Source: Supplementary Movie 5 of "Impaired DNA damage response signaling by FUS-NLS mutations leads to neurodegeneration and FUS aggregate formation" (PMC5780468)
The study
The authors make spinal motor neurons from human induced pluripotent stem cells of healthy people and of ALS patients with mutations in the nuclear localization signal of FUS. They grow them in microfluidic chambers, with cell bodies on one side and axons crossing 900 µm microchannels, and study DNA damage and axons.

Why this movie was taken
It compares lysosomes, labelled live with Lysotracker Red (shown yellow), at 21 days in vitro. Left column: distal readout, beside the channel exit; right: proximal readout, beside the channel entry near the cell bodies. Rows, top to bottom: mock-treated control; mock-treated FUS mutant; control with etoposide added to the proximal side only; to the distal side only; control with arsenite proximally only; distally only. Both compounds are used to induce DNA damage; chamber treatments lasted 72 h. The mutant line is not named. Widefield fluorescence; printed clock 0.0 to 119.4 s, 200 frames, about 0.6 s apart. Scale bar 10 µm.

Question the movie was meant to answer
How do lysosomes behave at each axon position, and does this depend on FUS genotype, compound or side of addition?

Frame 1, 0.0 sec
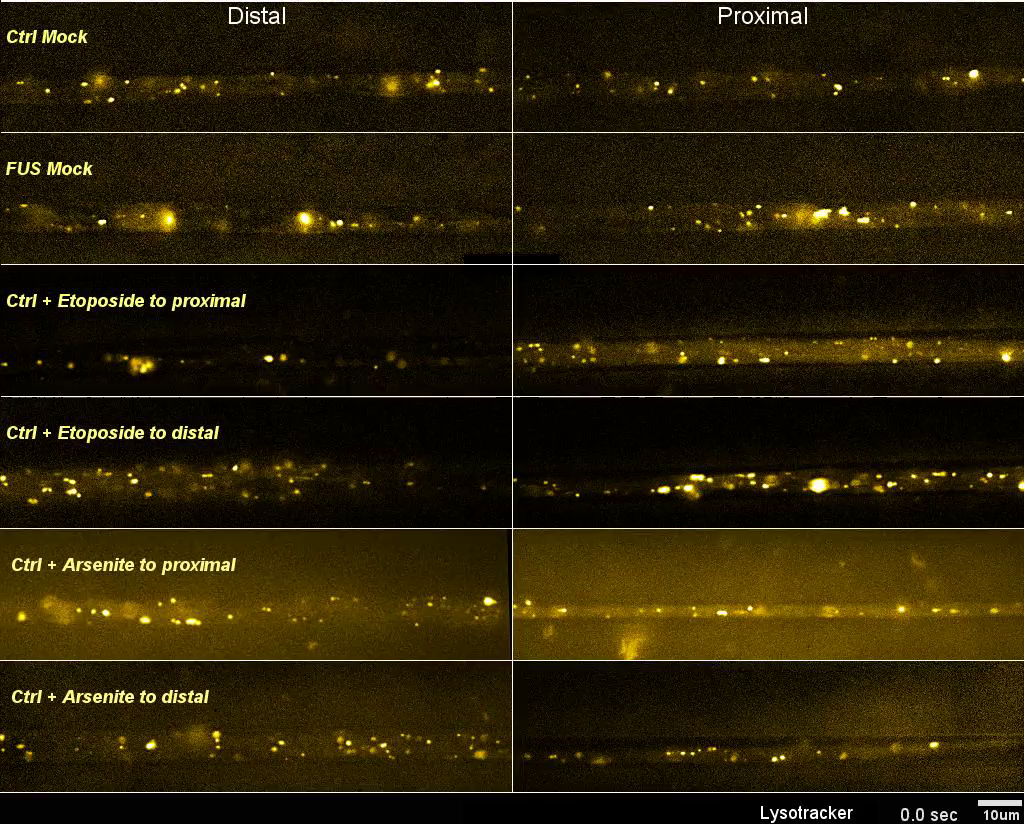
Motor axons in all twelve channel segments still hold acidic organelles, so even after 72 h of etoposide or arsenite they retain compartments that can concentrate Lysotracker, a weak base trapped where the V-ATPase proton pump keeps the lumen acidic. The dye marks lysosomes along with late endosomes and autolysosomes. In axons generally, kinesins carry such organelles outward and dynein carries them toward the soma along microtubules, delivering cargo for degradation and supporting membrane turnover.

The chambers separate distance from cause. Proximal drug reaches the cell bodies, where etoposide traps topoisomerase II on nuclear DNA and arsenite causes oxidative damage; distal drug meets axons without nuclei. If nuclear damage, or mutant FUS failing in the nucleus, disturbs transport, the distal axon might suffer although it was never directly exposed.

At this instant, small puncta lie scattered or in short rows along the channels, probably spread over several bundled axons. Larger bright bodies occur in the distal FUS mutant axons and in the proximal segment after distal etoposide; they could be clustered or swollen lysosomes, or varicosities. Background haze differs between panels, so brightness is a poor measure of acidity. One frame cannot separate moving from stalled lysosomes; the coming displacements must do that.

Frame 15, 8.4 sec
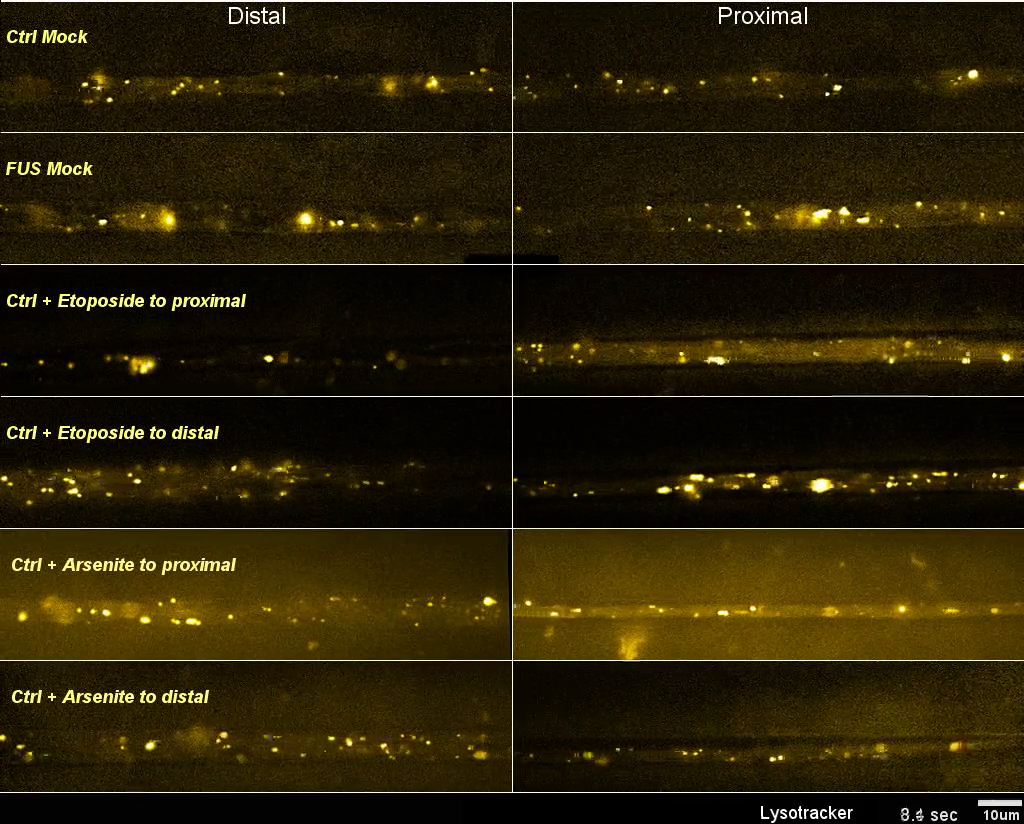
The axons are sorting into segments where motors visibly carry lysosomes and segments where the organelles hold their places. In mock control axons, small puncta leave their starting positions distally and regroup near the channel entry, while others stay put, the usual mix of runs and pauses. With proximal etoposide, a small pair near the cell bodies covers about 11 µm and by 8 s overlaps a bright neighbour, at about 1.7 µm/s once under way and so motor-driven. Proximal arsenite leaves the same region active: one lysosome enters and runs about 8 µm at 1.4 µm/s, while another travels about 10 µm the opposite way. With distal addition, small lysosomes still shift at both readouts. One larger body in the proximal axon glides about 5 µm after distal arsenite, so size alone does not prevent transport.

The distal lysosomes of both proximally treated conditions barely move, and the large bodies in distal FUS mutant axons are fixed, which fits stalled clusters or varicosities. Distal arrest after proximal exposure hints at a soma-derived defect, but eight seconds could also be a pause.

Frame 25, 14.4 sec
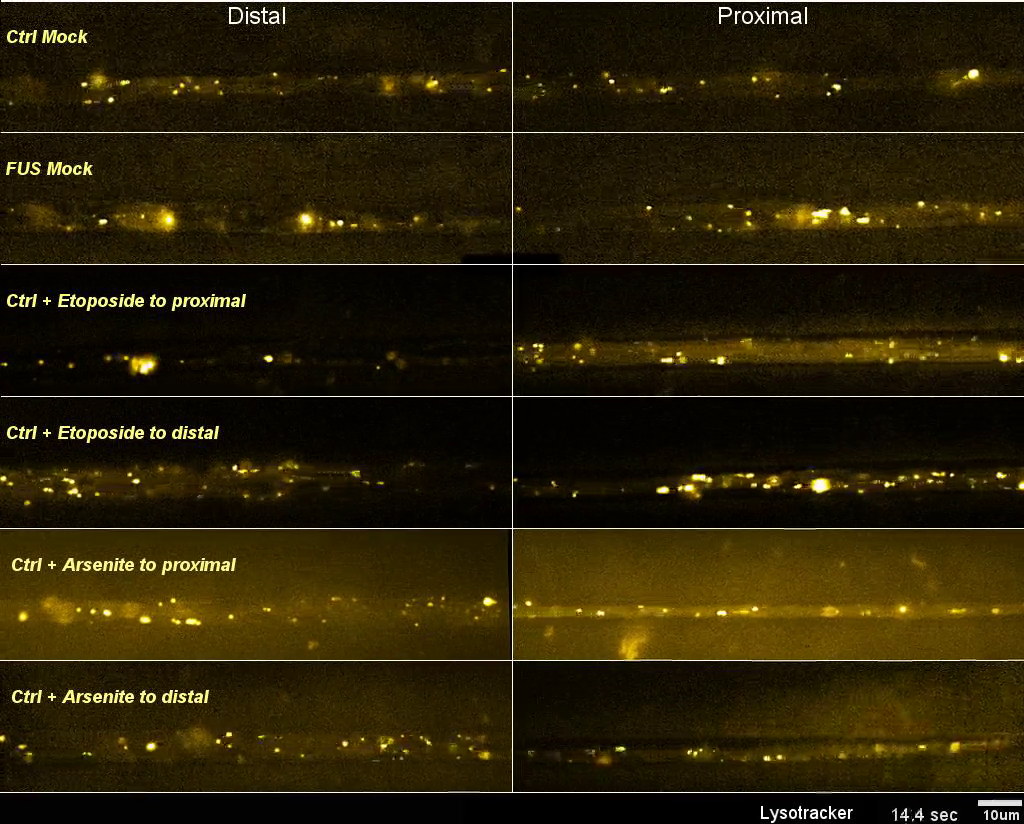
Near the proximally etoposide-treated cell bodies, motors carry the small pair straight on past its bright neighbour. It covers another 10 µm in 6 s (about 1.7 µm/s) in the same direction, passing a second parked lysosome on the way, while the neighbour barely moves. The encounter was therefore a pass rather than a fusion or a docking, probably on a separate track in the bundle. Such sustained transport means the drug has not removed working motors or usable tracks here.

Proximal arsenite likewise spares transport near the somata: the lysosome that entered earlier runs about 10 µm farther at 1.8 µm/s, keeping its direction. Distal lysosomes in both proximally treated conditions stay in place. After 14 s a short pause is a weaker explanation, though not excluded, and compression blurs the faintest organelles here. Small lysosomes keep shifting in mock control axons and after distal addition of either compound. The larger body that glided after distal arsenite now rests. In FUS mutant axons, the large distal bodies and most proximal lysosomes hold position, so reduced movement may not be purely distal.

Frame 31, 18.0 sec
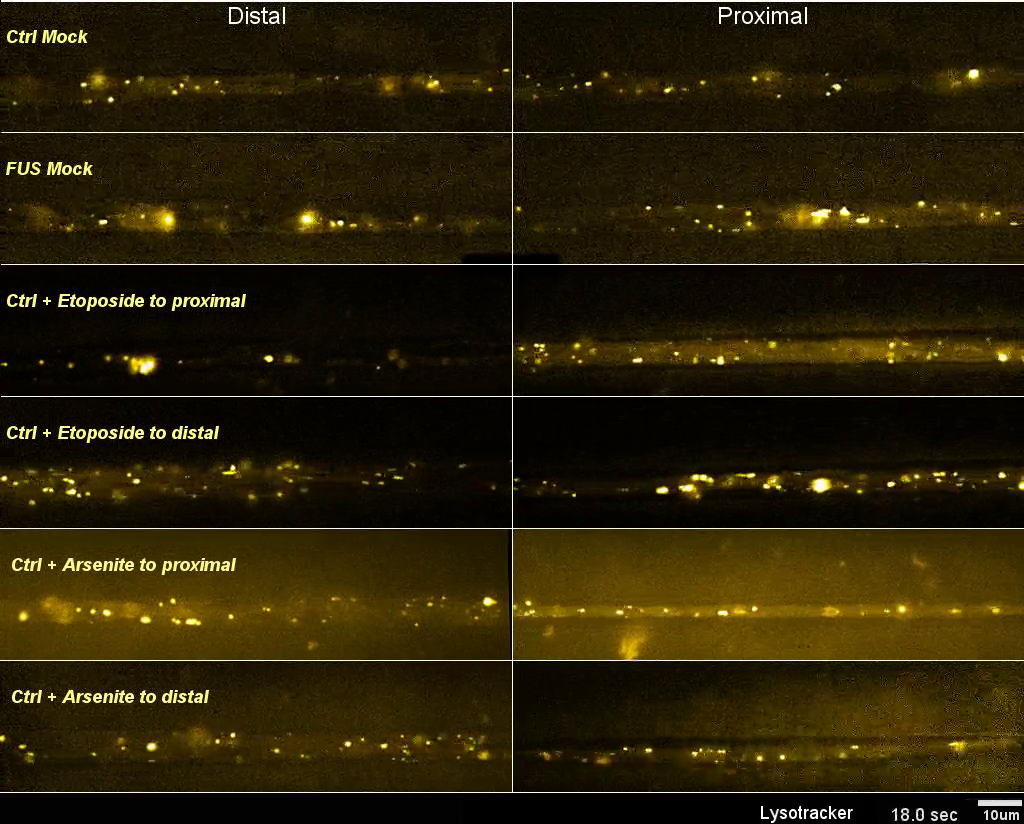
Motors are still carrying individual lysosomes near the proximally etoposide-treated cell bodies. The small bright pair that passed its neighbour continues about 7 µm in 3.6 s, roughly 2 µm/s, without changing direction. Its two parts stay together, so it is either one elongated organelle or two that travel as one, and the lysosome left nearer the neighbour is a parked one it has passed.

After proximal arsenite, two lysosomes near the entry converge: one advances about 4–5 µm while another comes about 2–3 µm the opposite way, so both motor directions work there. After distal etoposide, small lysosomes redistribute along the distal axons, and others shift around the large proximal body, which stays fixed. After distal arsenite, small lysosomes also change spacing at the proximal readout. Direct drug exposure of the axon therefore leaves motors and microtubules usable.

The distal lysosomes after proximal etoposide or arsenite remain parked. The large distal FUS mutant bodies do too, though small proximal lysosomes make slight shifts. The longer stillness favours impaired transport over brief pausing, but control lysosomes also pause.

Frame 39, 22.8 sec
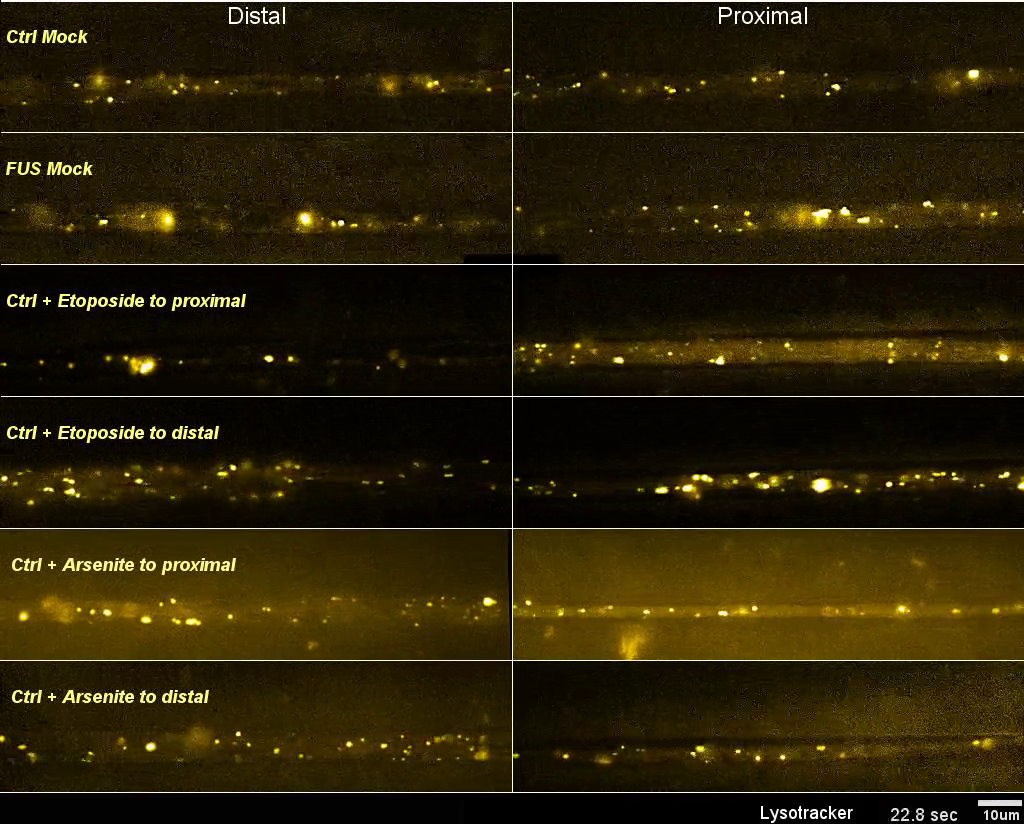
After distal arsenite, motors are hauling a larger acidic body along the proximal axon. It advances about 6 µm over 4.8 s, slightly above 1 µm/s, and keeps a fairly steady course. If this is the body that glided and then rested, its stop was a pause between runs, so its motors and track stayed usable.

Near the proximally etoposide-treated cell bodies, the bright pair moves about 4–5 µm farther from the stationary neighbour and then halts at about 21 s, ending a one-way run of more than 30 µm. The distal lysosomes of that condition still hold their places. After distal etoposide, small lysosomes spread out along the distal axons.

Near the proximally arsenite-treated cell bodies, the two converging lysosomes pass each other at about 19 s and keep going, one for about 6 µm and the other for about 3–4 µm. They neither fuse nor stop, which fits separate tracks or separate axons, and transport there does not look blocked. The distal lysosomes of that condition stay put. The large distal FUS mutant bodies remain essentially fixed, with only small shifts among the proximal lysosomes.

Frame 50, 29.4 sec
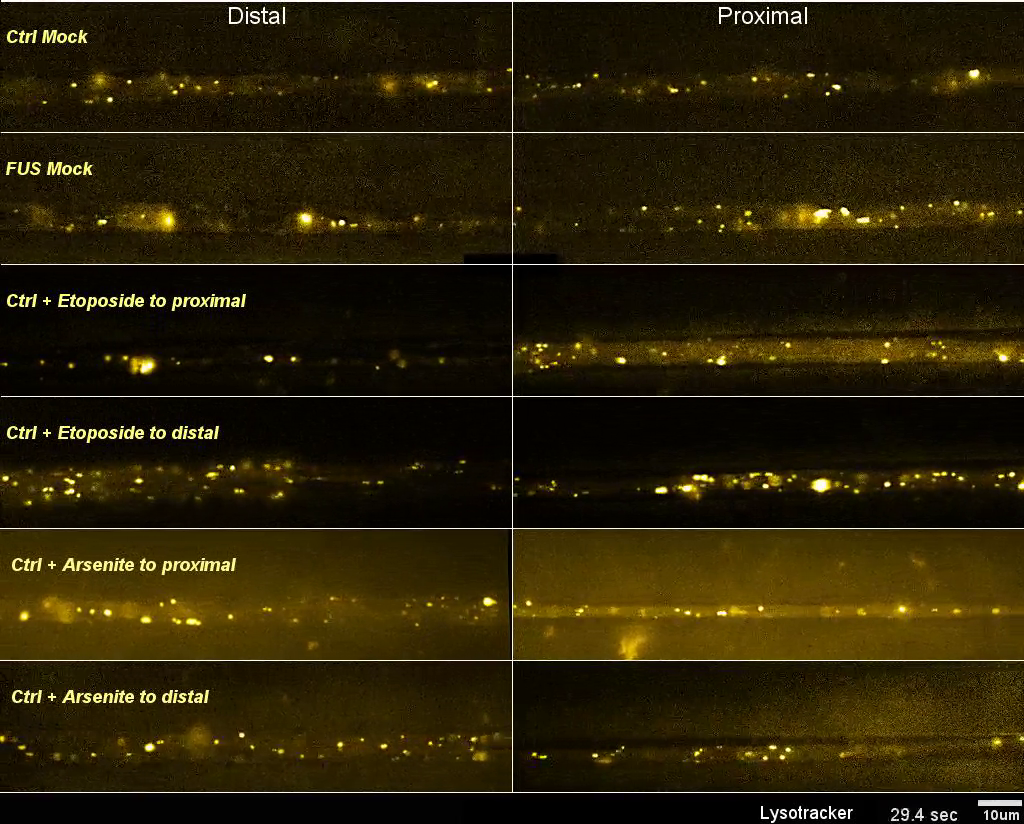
After distal arsenite, motors deliver a lysosome to a group of others along the proximal axon in one fast run. It covers about 9–10 µm, nearly all within the first 3 s (about 3 µm/s), then stays with neighbours that remain resolvable, so they probably share a stopping site and have not visibly fused. Farther along the same channel, a larger acidic body, probably the earlier traveller, creeps about 2–3 µm the opposite way. Bidirectional traffic implies that both motor polarities still work, although the two cargoes may occupy different axons.

FUS mutant axons are not uniformly stalled. Near the channel entry, one small lysosome travels about 7 µm at roughly 1 µm/s, comparable to an apparent mover in proximal control axons. This weakens my earlier suggestion of a proximal deficit, while the large distal bodies remain fixed.

After proximal arsenite, the long-distance traveller near the entry adds about 10 µm at 1.5 µm/s, whereas the distal lysosomes stay parked. The distal lysosomes after proximal etoposide also barely shift. In both conditions the defect lies far from the exposed somata.

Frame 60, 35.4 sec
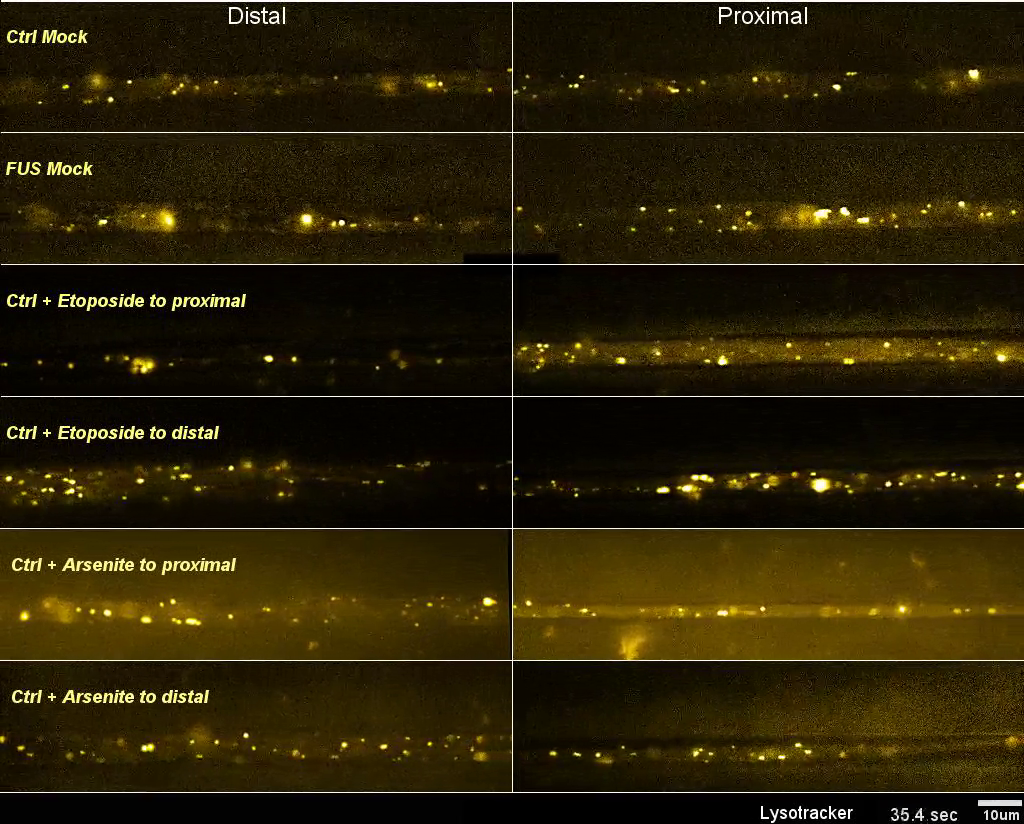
Near the proximally etoposide-treated cell bodies, motors pull a bright acidic organelle away from a parked lysosome and carry it about 8–9 µm toward the stationary neighbour in 6 s, averaging about 1.4 µm/s. It is a new cargo coming from the far side, because the body that earlier ran past the neighbour is still resting where it stopped. Its progress is uneven, and it ends as a close doublet, short of the neighbour. The doublet could be two tethered lysosomes or a chance overlap.

After distal arsenite, the larger acidic body in the proximal axon creeps another 3–4 µm in its recent direction, while smaller lysosomes in the same channel change spacing. A recently gathered group also rearranges, so that shared stop was probably temporary. Small lysosomes also redistribute in distal axons exposed directly to etoposide.

After proximal arsenite, the traveller near the entry covers 6 µm more and reaches a bright parked body at about 34 s. Lysosomes far from proximally treated somata remain parked. The large distal FUS mutant bodies stay fixed, and most proximal mutant lysosomes pause, though one leaves a parked neighbour and runs 5–6 µm.

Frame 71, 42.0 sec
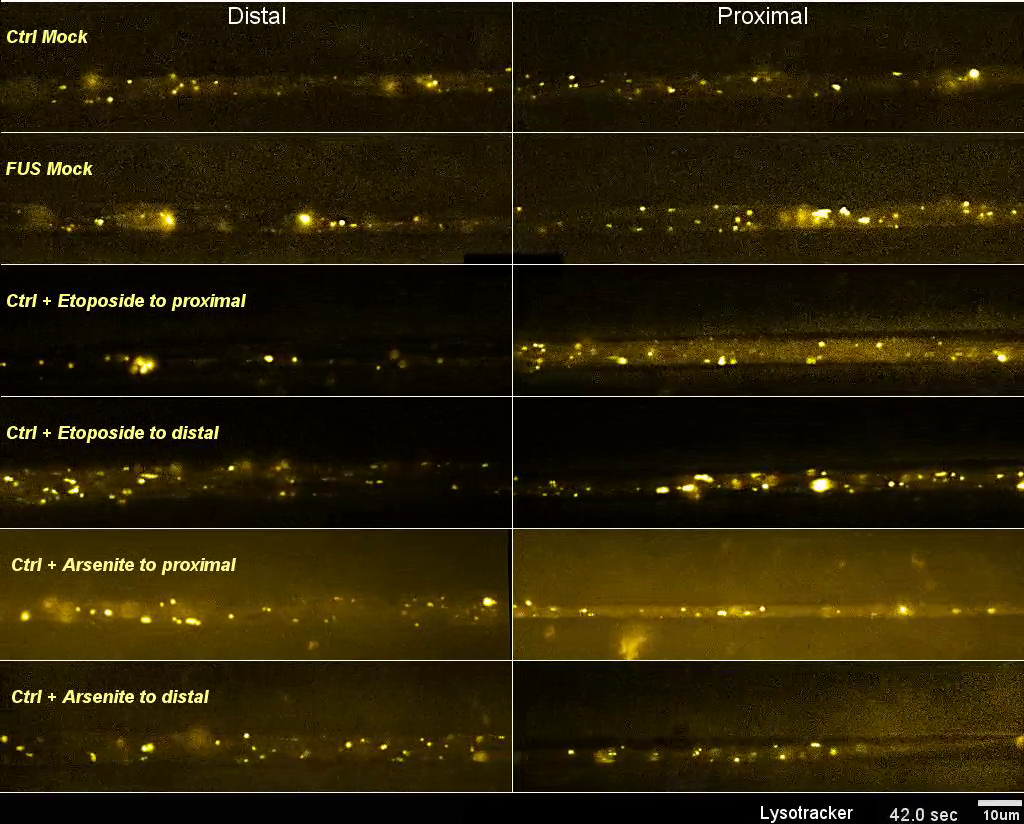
Motors continue to carry the bright organelle near the proximally etoposide-treated cell bodies. It moves about 8 µm farther toward its stationary neighbour, averaging roughly 1.2 µm/s, but seems to hesitate midway and cover most of the distance at the end. Such stop-and-go progress is typical of cargo that loses and regains motor engagement. It now lies close to another punctum on the far side of the bundle, so the earlier doublet was probably a passing overlap rather than a fused or stable pair.

Proximal control axons show a comparable run: one small lysosome appears to travel about 10 µm, near 1.5 µm/s, past a parked one. After proximal arsenite, the traveller near the entry emerges beyond the bright parked body and covers about 4 µm, so that meeting was a delay rather than a capture. After distal arsenite, some proximal lysosomes advance about 4 µm while others between them stay put, which argues against bulk axon drift.

Directly etoposide-exposed distal axons still redistribute small lysosomes. The large distal FUS mutant bodies and the distal lysosomes after proximal arsenite remain parked. Those after proximal etoposide do too, except for two faint puncta that slip about 3 µm each, so the arrest there is not absolute.

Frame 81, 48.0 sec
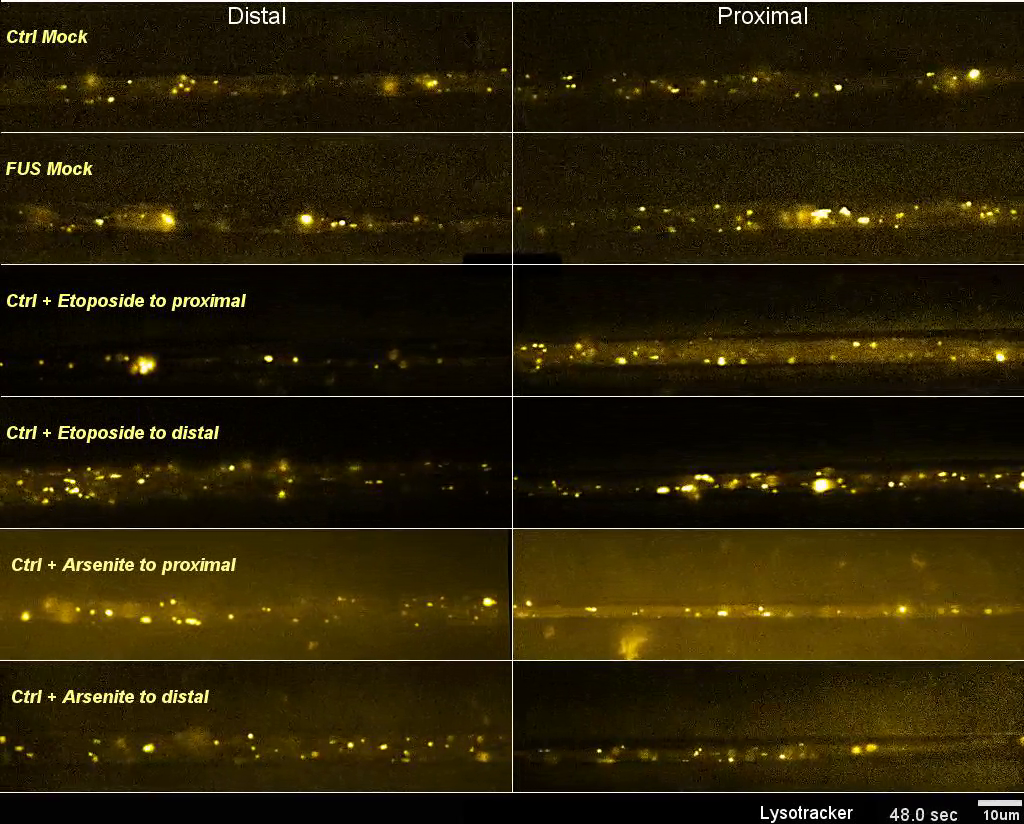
After distal arsenite, motors restart an acidic body that had paused in the proximal axon and carry it 8–9 µm, averaging about 1.4 µm/s. It is a different cargo from the large body that crept toward the end of the segment. A smaller lysosome from behind travels about 9 µm, closes on it, and the two end as a resolvable doublet, so they have met without visibly fusing. Tethering or neighbouring tracks could explain this.

Near the proximally etoposide-treated cell bodies, the bright organelle runs about 4 µm farther toward its stationary neighbour within 2 s, then stops. Its companion across the bundle has meanwhile run about 8 µm the other way, confirming a chance encounter. The abrupt stop suggests motor disengagement or docking rather than gradual slowing.

Near the proximally arsenite-treated cell bodies, a small lysosome leaves a parked group and runs about 11 µm at close to 2 µm/s, past another parked organelle, while the earlier traveller advances about 4 µm and then stops. Distal lysosomes in both proximally treated conditions remain parked, as do the large distal FUS mutant bodies, while small lysosomes regroup in distal control axons and disperse in those exposed directly to etoposide.

